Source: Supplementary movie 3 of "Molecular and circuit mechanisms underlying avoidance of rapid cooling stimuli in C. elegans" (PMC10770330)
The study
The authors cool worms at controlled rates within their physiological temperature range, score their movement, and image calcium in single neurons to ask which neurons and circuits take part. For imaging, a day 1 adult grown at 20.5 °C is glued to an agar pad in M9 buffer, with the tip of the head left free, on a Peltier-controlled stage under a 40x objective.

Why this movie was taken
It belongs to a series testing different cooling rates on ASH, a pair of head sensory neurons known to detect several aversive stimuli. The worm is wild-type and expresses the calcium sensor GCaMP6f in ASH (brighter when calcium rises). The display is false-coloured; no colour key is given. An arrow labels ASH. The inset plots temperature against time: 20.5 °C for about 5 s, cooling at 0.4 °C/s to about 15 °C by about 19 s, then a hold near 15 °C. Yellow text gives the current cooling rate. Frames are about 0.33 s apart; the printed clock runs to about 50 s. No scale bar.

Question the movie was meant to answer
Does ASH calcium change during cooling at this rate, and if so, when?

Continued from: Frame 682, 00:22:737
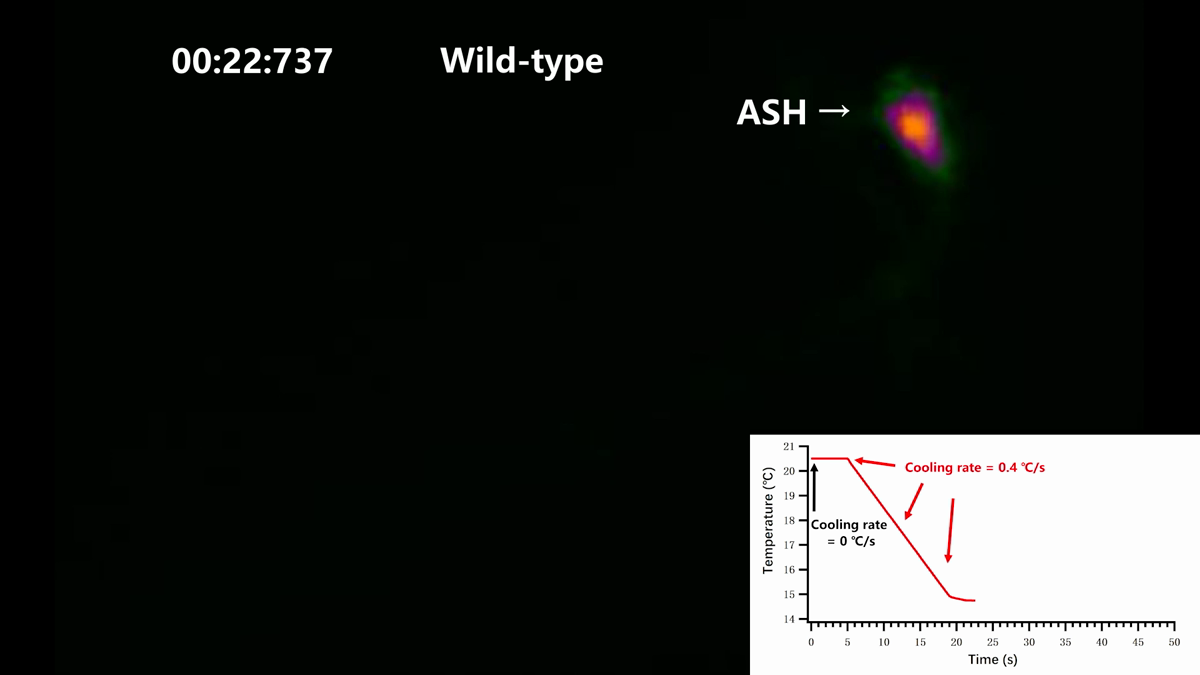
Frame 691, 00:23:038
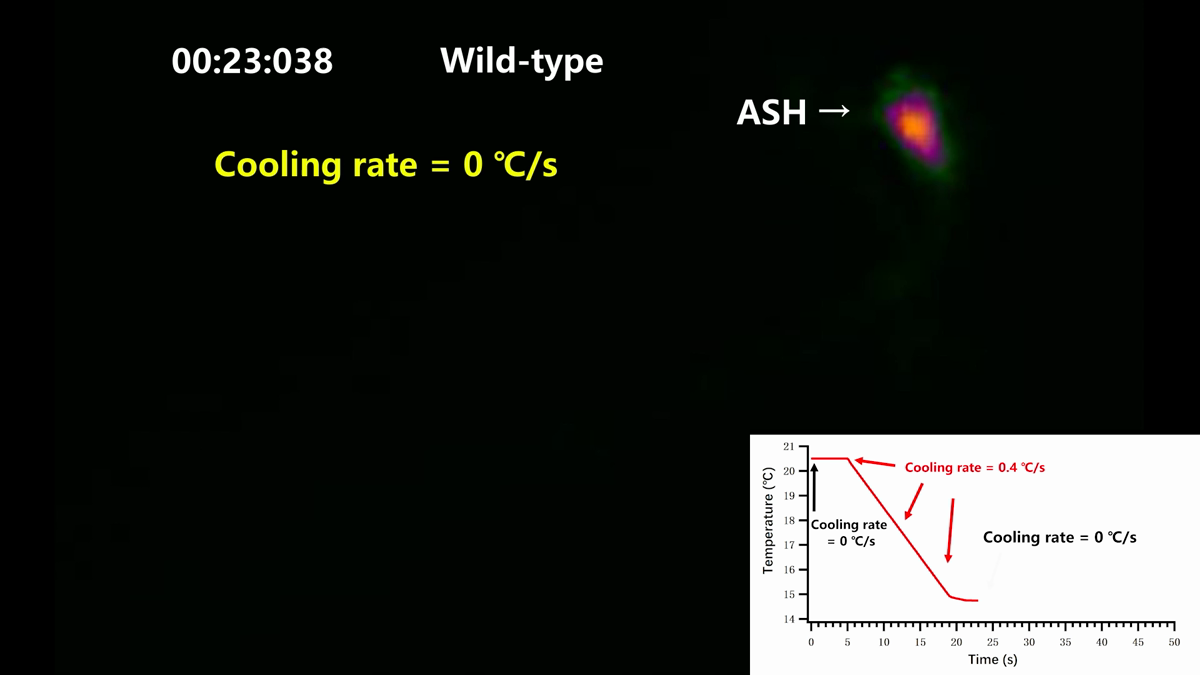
ASH stays without a calcium rise as the worm enters the labelled 0 °C/s phase. Over these 0.3 s, GCaMP6f in the cell body and the barely visible dendrite does not change beyond frame-to-frame flicker. The interval is too short to test a slow response.

The label is not a fresh stimulus for the neuron: the temperature trace had already flattened near 14.75 °C by about 21 to 22 s, so any delay after cooling stopped should be counted from there or from the bend at 19 s. The worm now sits about 5.75 °C below its growth temperature with cooling over. A calcium rise from here could not be driven by ongoing cooling, unless the tissue lags far behind the stage. It would point instead to slow sensing of absolute cold, delayed input from other neurons, or spontaneous activity.

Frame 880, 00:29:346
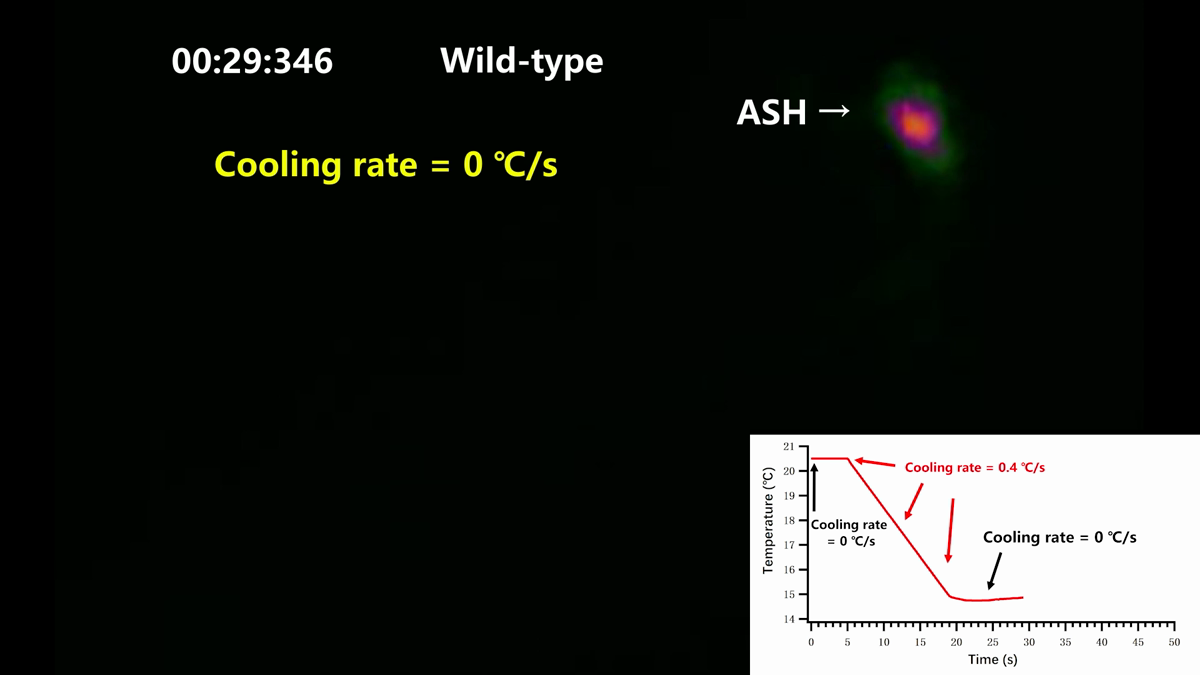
ASH shows no delayed calcium rise during its first ten seconds near 15 °C. Instead, GCaMP6f in the cell body fades smoothly by about 12% over these six seconds. The core loses about a sixth of its peak brightness and its hottest part shrinks by half, while the soma's outline keeps its size, so the dim rim widens because the core retreats within it, most clearly toward the dendrite end. The dendrite stays almost invisible. Bleaching plus continued focus drift probably accounts for this. A slow fall in resting calcium would also dim the core, and one neuron without a reference signal cannot rule it out.

The steady fade is hard to attribute to temperature, since the worm is no longer cooling; the trace in fact creeps up from about 14.75 to 14.9 °C. The continued silence weakens both slow sensing of absolute cold and delayed recruitment through other neurons, though a weak response could be hidden by the fading baseline.

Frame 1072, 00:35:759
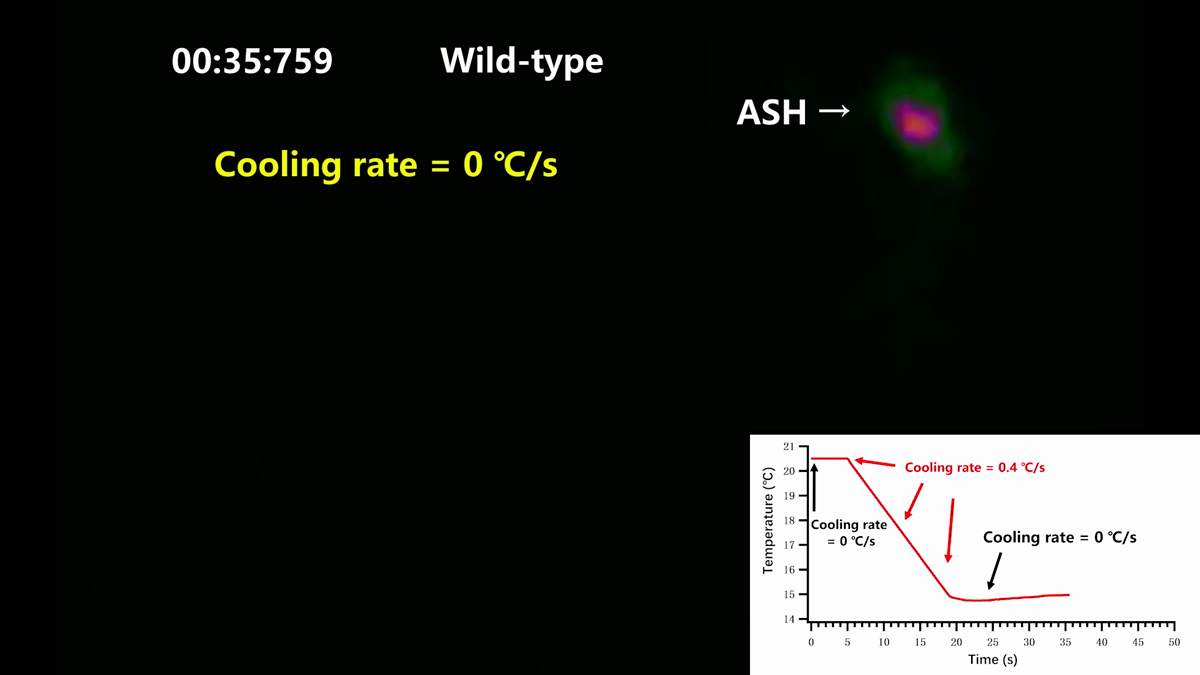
ASH remains without a calcium transient about 16 s after the cooling ramp ended. Over these six seconds GCaMP6f in the cell body only dims gradually, by about another 11%: the hottest part of the core weakens and contracts inside an outline of unchanged size, with no step or rebound, and the dendrite stays almost invisible. The soma now barely moves, so bleaching probably contributes more than displacement, although focus drift and a slow fall in resting calcium remain possible.

The temperature trace rises only from about 14.9 to 15.0 °C, too little to explain the fade through a temperature effect on the sensor. Prolonged cold near 15 °C therefore has not visibly recruited ASH, directly or through other neurons. However, this worm has received no known ASH stimulus, so the movie does not show that this neuron could respond.

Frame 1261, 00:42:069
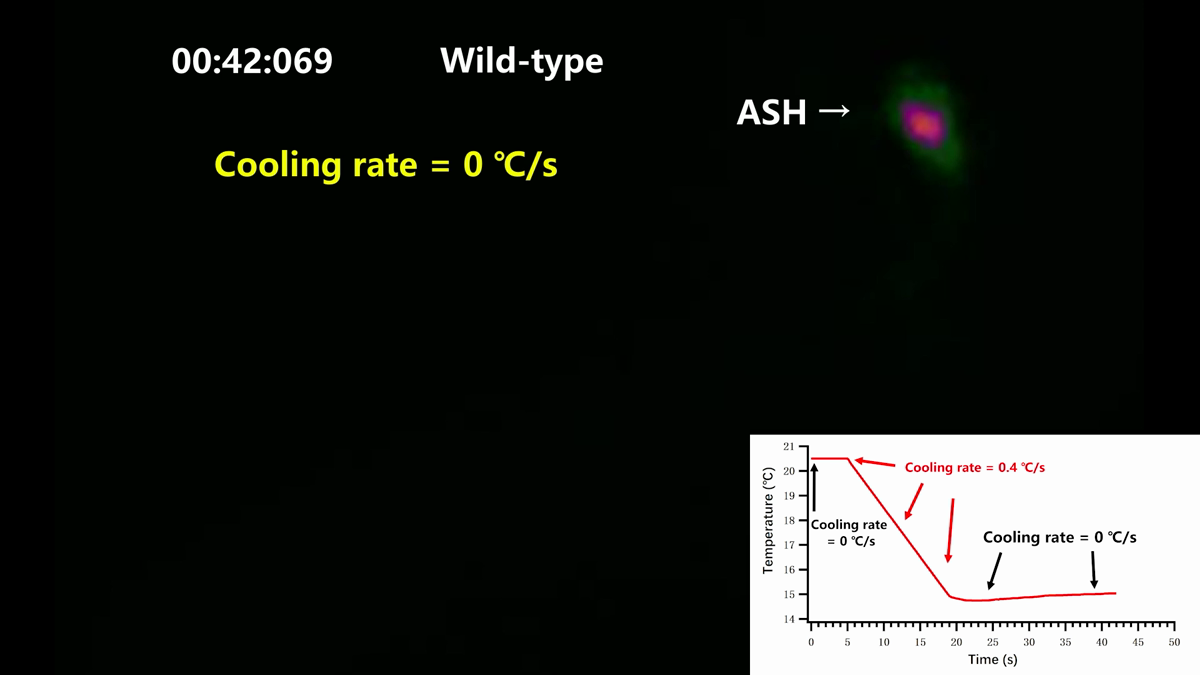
ASH shows no calcium transient through another six seconds near 15 °C, about 23 s after the ramp ended. GCaMP6f summed over the cell body keeps falling at its earlier pace, by about 13%, but the loss now comes from the dim rim: the soma's outline draws in while its core stays level, even brightening marginally near 37 to 40 s before easing back. The soma begins to drift sideways at the same time, so a change of focus that gathers light back into the core explains this better than calcium entry, which would have raised the total. The dendrite remains almost invisible.

The fade has not sped up or turned into a step, which fits gradual bleaching with some focus drift better than a newly triggered inhibition, although a slow fall in resting calcium still cannot be excluded. The absence of spontaneous transients also suggests that this neuron receives little strong excitatory drive from the rest of the circuit while cold. With temperature now almost flat at about 15.0 °C, a response beginning later would be difficult to link to the cooling ramp itself.

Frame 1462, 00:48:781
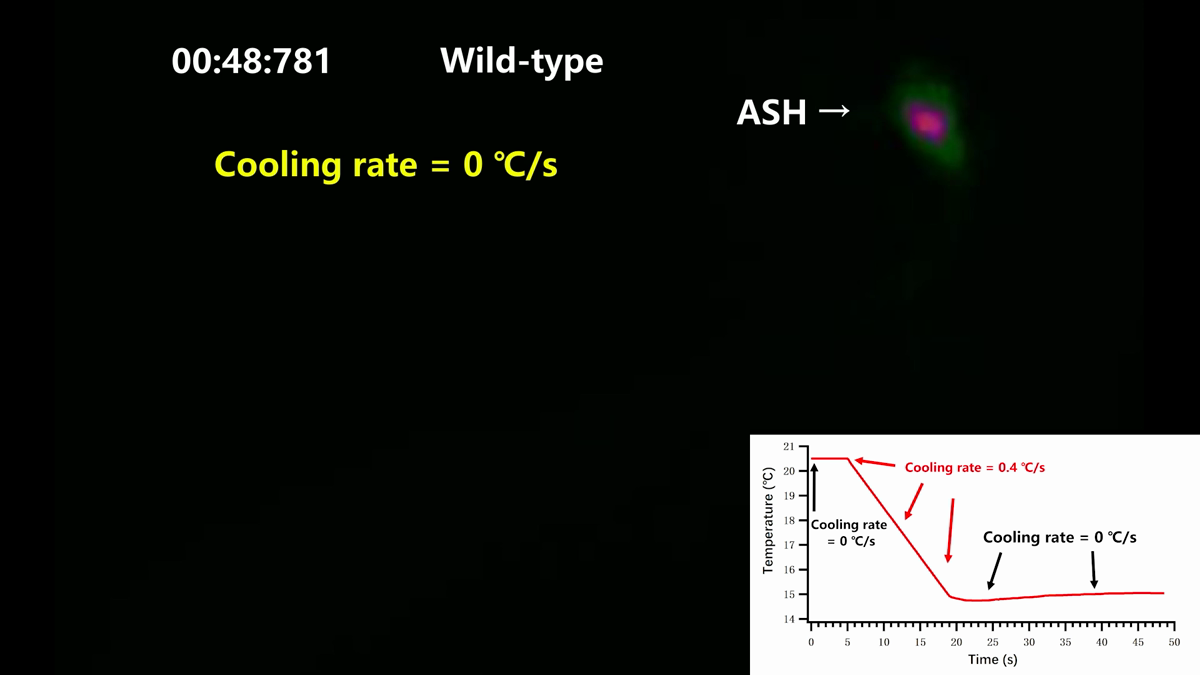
ASH nears the end of the recording as it spent the whole stimulus, without a visible calcium transient. Over these seven seconds near 15.0 °C, GCaMP6f in the cell body only continues its slow fade, by about a sixth of what was left: the core gradually loses its brightest level, the soma's outline shrinks slightly, and the dendrite stays almost invisible. Because this dimming continues with temperature essentially flat and little displacement, bleaching remains its most likely cause, though a slow fall in resting calcium is not excluded.

For this neuron, then, cooling at 0.4 °C/s from 20.5 to about 15 °C evoked no detectable response during the ramp, at its end or during some 30 s of cold. That does not make ASH insensitive to cold: faster cooling might bring its depolarisation to the level that opens calcium channels before adaptation cancels it. Recordings at other rates, with a known ASH stimulus as a positive control, would test this.

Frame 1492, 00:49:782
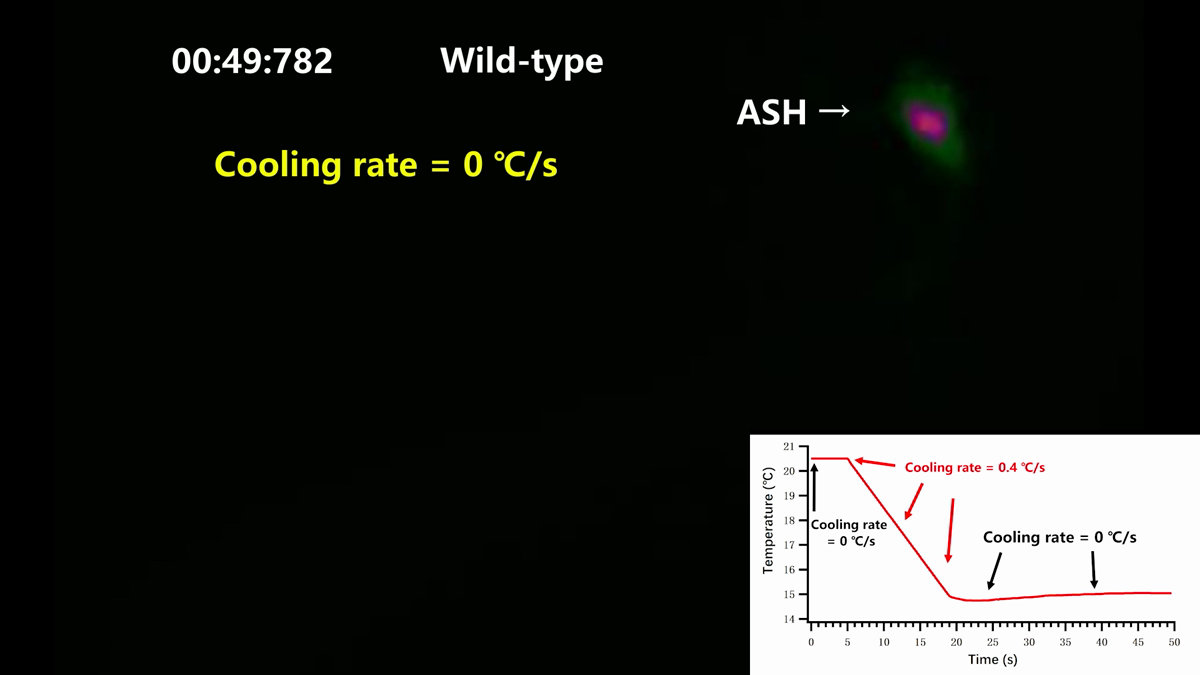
ASH shows no calcium rise through this last second near 15.0 °C. GCaMP6f in the cell body changes by only about 1%, the soma hardly moves and the dendrite remains almost invisible.

Because the slow fade is hardly measurable over so short a time, this interval cannot help separate bleaching from a small fall in resting calcium. It does close the record, about 31 s after the ramp ended, without a late transient. In this one neuron, then, the movie's answer is no visible calcium rise at 0.4 °C/s. Whether that reflects the rate, the temperature range or a lack of cold sensitivity needs the other recordings in the series.

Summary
ASH is an amphid sensory neuron with a ciliated dendrite at the nose. In other work, noxious stimuli depolarise it, calcium enters and its output promotes backing away. Here GCaMP6f tested whether cooling engages it. From 0 to 5 s, at 20.5 °C, ASH showed no transient, but its signal already faded by roughly a tenth. Cooling at 0.4 °C/s then took the worm to about 15 °C by 19 s, and no transient appeared; the only upturn, one or two per cent near 10 s, came while the soma was displaced. At 16 s the soma and dendrite base shifted abruptly and blurred with almost no loss of total light, probably through head movement or refocusing. Neither the end of cooling nor some 31 s of cold, with a dip to 14.75 °C and a slow return to 15.0 °C, evoked a transient.

Across the whole movie the displayed soma signal fell smoothly to somewhat over a third of its starting value. The fall was fastest before cooling began and did not speed up during the ramp, so bleaching, with focus drift, probably explains most of it. Falling calcium is not excluded.

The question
No visible calcium rise occurred in this ASH neuron during cooling at 0.4 °C/s, so there is no response time to report. The frames at 13.722 and 18.831 s, compared with 0 s, show no activation during the ramp; those at 29.346 and 49.782 s show no delayed activation.

The movie answers the question clearly for a large excitatory response in this worm. The study's companion recording (Supplementary Movie 4) shows what such a response looks like: in ASH cooled at 2.7 °C/s over nearly the same range, the soma brightened by about half, starting near 7 s, some 2 s after cooling began, and peaking near 11 s. Reaching about 15 °C is therefore not enough by itself, and the comparison favours a need for faster cooling. The two recordings appear to come from different neurons, however, and this one has no positive control of its own. The gradual fade could also hide a weak rise or include a real fall in calcium.

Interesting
1. The soma signal fell before, during and after cooling. Cooling might lower resting calcium, but the fade began at 20.5 °C, and ASH in the 2.7 °C/s recording also faded before cooling and ended far below its start, so confidence in a cold-driven calcium fall is very low. Worms held at 20.5 °C under the same illumination, with a calcium-insensitive red reference in ASH, would settle this.

2. The dendrite lost proportionally more signal than the soma by 18.831 s. It might have lost calcium differently, but much of the loss came in the single step at 16 s, together with the blur, so a focus change is likelier. Confidence in compartment-specific signalling is low. Fast volumetric imaging of GCaMP6f and a reference protein would test it.

3. The soma shifted at 16 s, and by a similar distance but more slowly between about 7 and 10 s, without a preceding ASH transient. If these were head contractions, other neurons or spontaneous activity may have driven them. I am confident of the shifts, but not of their cause or any link to cold. Repeated trials with stage tracking, constant-temperature controls and simultaneous imaging of head muscle and AVA would test this.

